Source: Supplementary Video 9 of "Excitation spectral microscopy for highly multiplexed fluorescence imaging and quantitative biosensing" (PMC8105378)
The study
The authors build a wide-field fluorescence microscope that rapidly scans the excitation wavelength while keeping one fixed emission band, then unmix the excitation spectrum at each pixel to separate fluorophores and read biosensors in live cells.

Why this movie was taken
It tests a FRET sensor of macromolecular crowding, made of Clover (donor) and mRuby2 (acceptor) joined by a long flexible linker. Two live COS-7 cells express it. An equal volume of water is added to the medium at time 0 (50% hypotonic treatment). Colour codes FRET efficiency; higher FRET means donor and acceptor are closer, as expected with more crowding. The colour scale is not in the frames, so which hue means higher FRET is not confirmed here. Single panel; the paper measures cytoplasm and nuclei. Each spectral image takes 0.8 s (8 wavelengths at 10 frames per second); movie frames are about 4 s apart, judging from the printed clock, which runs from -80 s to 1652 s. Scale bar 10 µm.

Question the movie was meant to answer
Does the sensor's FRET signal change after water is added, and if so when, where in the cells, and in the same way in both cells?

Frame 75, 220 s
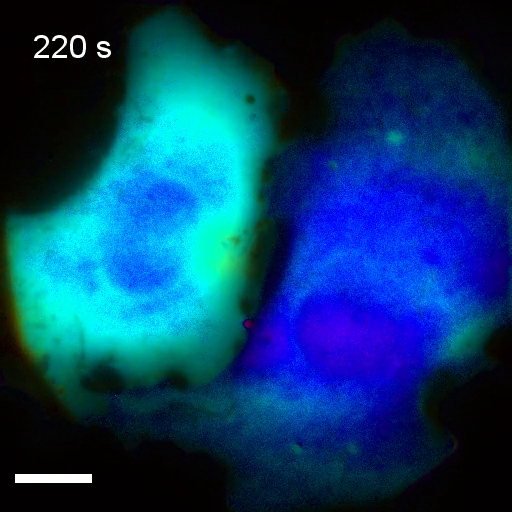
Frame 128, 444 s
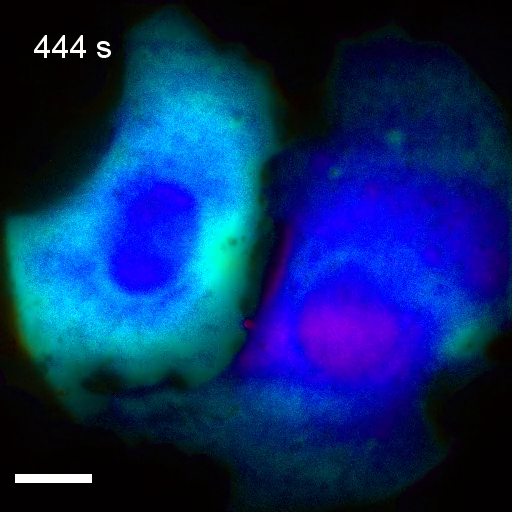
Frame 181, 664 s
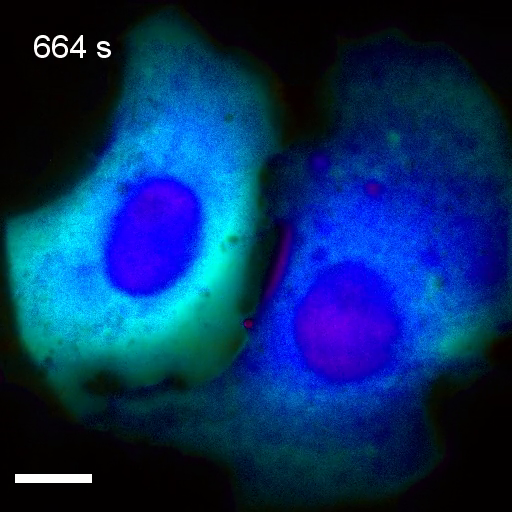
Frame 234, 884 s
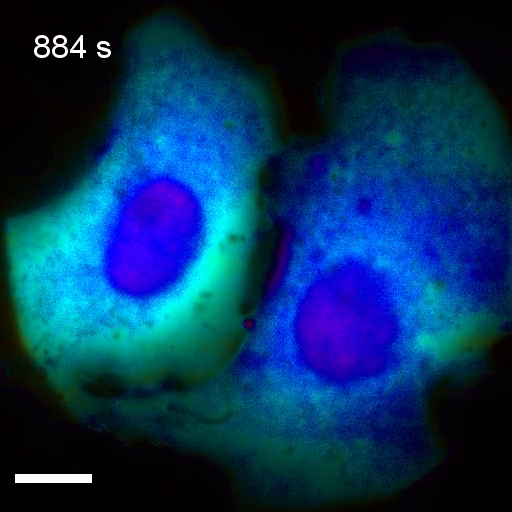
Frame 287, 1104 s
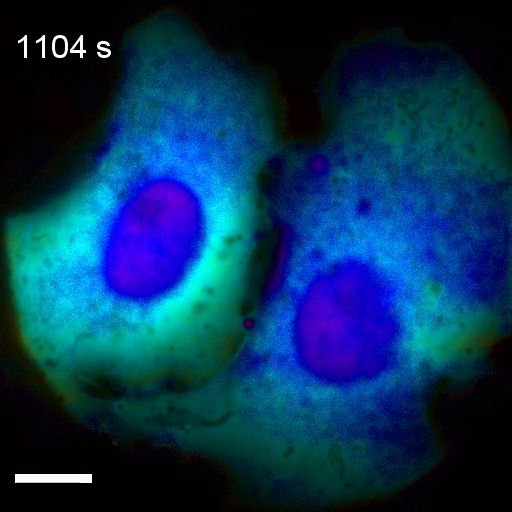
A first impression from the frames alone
Nuclear and cytoplasmic FRET, matched at rest, separate after water and do not rejoin. Seen: before water there is no clear nuclear-cytoplasmic step. By 60-160 s both nuclei lead the shift. At 1652 s both remain sharply distinct, while the larger cell's cytoplasm is past rest and the smaller cell's is part-way back. Known: water crosses the nuclear envelope readily, so simple dilution and re-concentration should affect both compartments together. Inference: the compartments may partition diluted macromolecules differently. For example, chromatin may hold nuclear volume while cytoplasmic macromolecules re-concentrate, or large assemblies may dissociate only in the nucleus. A compartment-specific effect on the fluorophores (ions, pH) is an alternative. A uniform bleaching drift does not easily create a lasting boundary.

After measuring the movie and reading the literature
Cell nucleus recovers less after water shock
In two of two cells given water, a crowding sensor that read the same in nucleus and cytoplasm fell further in the nucleus and recovered less there, so the two stayed apart to the end of the 27-minute film; the source paper already plots and discusses this.

What is missing comes first. The claim that this is crowding, and any cause, needs an insensitive tandem, pH and bleaching controls, and 3D volumes; none can be had from these frames. The count is two cells in one movie.

Before water, nucleus and surrounding cytoplasm give the same FRET in 2 of 2 cells, within 0.001. After water both fall, and the nuclei fall further. Cell 4 separates by about 20 s, but cell 3 only by about 114 s, so 'both by 60 s' is true of 1 of 2 cells. From 500 s to the end the cytoplasm reads higher in 12 of 12 sectors round each nucleus, in both cells, ending at gaps of 0.034 and 0.028.

The compartments also recover differently. Perinuclear cytoplasm regains 0.53 (cell 3) and 1.25 (cell 4) of its own drop; the nuclei regain 0.11 and 0.38. The cytoplasm passes rest in 1 of 2 cells, by a small amount (median +0.007).

Some measurements go against a simple reading. Focus-like steps make 0.012 of the 0.034 gap in cell 3, though only 0.003 of 0.028 in cell 4; between steps the gap still grows in both, and it levels late in cell 3. In cell 4 the cytoplasm dims more than the nucleus, so acceptor bleaching may contribute to its recovery and overshoot. In Video 8, after hypertonic shock, the nucleus also ends below the cytoplasm in 2 of 2 cells. Volume recovery cannot explain that, nor the nuclei's deeper fall before recovery starts. Background light is disfavoured because recovery in cell 4 hardly depends on brightness.

The best explanation is that the cytoplasm recovers volume while the nucleus stays diluted, at about 50%. In support, nuclear outlines do not shrink between 580 and 1631 s in 2 of 2 cells, although focus limits this. The first reader's idea that nuclear volume is held fits, but it is untested; selective loss of nuclear assemblies has no support here.

The finding is in the source paper. Fig. 4h plots these same nuclei and cytoplasms to about 1650 s, with common start, deeper nuclear fall and separate ends. The text says that the cytoplasm dropped slower than the nuclei, that some cells recovered completely, and suggests regulatory volume decrease in the cytoplasm. The supplement adds only captions. Other papers opened measure nuclear volume, density or other sensors. Only the nuclear outline is extra, and it is weak. The score is low.

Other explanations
1) Different sensor response or composition in each compartment. For: nucleus ends below cytoplasm after both opposite shocks (2 of 2 cells each). Against: a merely less responsive nucleus would fall less after water; here it falls more. About 18%.
2) Acceptor bleaching, which raises apparent FRET because donor bleed-through is fixed at 7% (my inference). For: in cell 4 perinuclear brightness falls more than nuclear (0.843 to 0.639, -24%; 0.871 to 0.719, -17%; 650 to 1640 s), in the cell whose cytoplasm overshoots. Against: in cell 3 the falls are alike (-16% ring, -15% nucleus) yet the gap still grows, though 42-50% of those pixels are saturated at 650 s, so this is weak. It would not explain the early nuclear lead. About 15%.
3) Compartment pH, ion or maturation effect. Untested. About 10%.
4) Additive autofluorescence or background. Against: cell-4 recovery is nearly flat across brightness (0.026-0.030). For, weakly: dim pixels read 0.004-0.010 high at rest and end value correlates with dimness in cell 4 (Spearman -0.34). About 4%.
5) Focus or display artefact. For: steps make 0.012 of 0.034 in cell 3. Against: 0.003 of 0.028 in cell 4, and growth between steps in both; authors' own traces agree. About 3% as the whole cause.

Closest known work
Nearest: PMC8105378 (source, opened): same cells, same gap, plotted and explained. Left as new: only the non-shrinking nuclear outline (2 cells, focus-limited).
PMC10850064 (N2FXm, passages opened): reports that Finan et al. found nuclear swelling saturates in hypo-osmotic shock; own hyperosmotic data show nucleus and cytoplasm shrinking together. Differs: volume, not crowding.
PMC9410708 (passages opened): yeast nuclei act as osmometers and keep N/C ratio after hypo-osmotic shock; suggests mammalian N/C could vary through envelope tension. A swelling-limited nucleus would predict less nuclear dilution, opposite to the movie.
PMC7732746 (passages) and PMC12356907 (passages): nucleoplasm less dense than cytoplasm, robust ratio; no hypotonic time course in the passages returned.
PMC12676226 (passages): crowding FRET sensor in organelles; not this experiment.
PMC13419497 (preprint, passages): nuclear size sets nucleoplasmic crowding in fission yeast.
Finan 2009 itself was not opened.

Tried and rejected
First hand-placed regions were misplaced by the sheet-title offset; replaced by segmented nuclei and perinuclear rings and sectors. Threshold segmentation gave 40% growth of nucleus 4, rejected because it depends on the widening gap; steepest-edge outlines used instead, unreliable before 576 s. The lamella focus metric did not jump at 576 s, so the focus steps are inferred from image sharpening and trace steps. My first wording that nucleus 3 does not recover at all was wrong: from its own minimum (~784 s) it rises 0.006. My first wording that brightness falls alike in both compartments holds in cell 3 only. No duplicated frames. Background tested and disfavoured. Hand-placed spots in Video 8 gave the same direction as later core/ring regions.

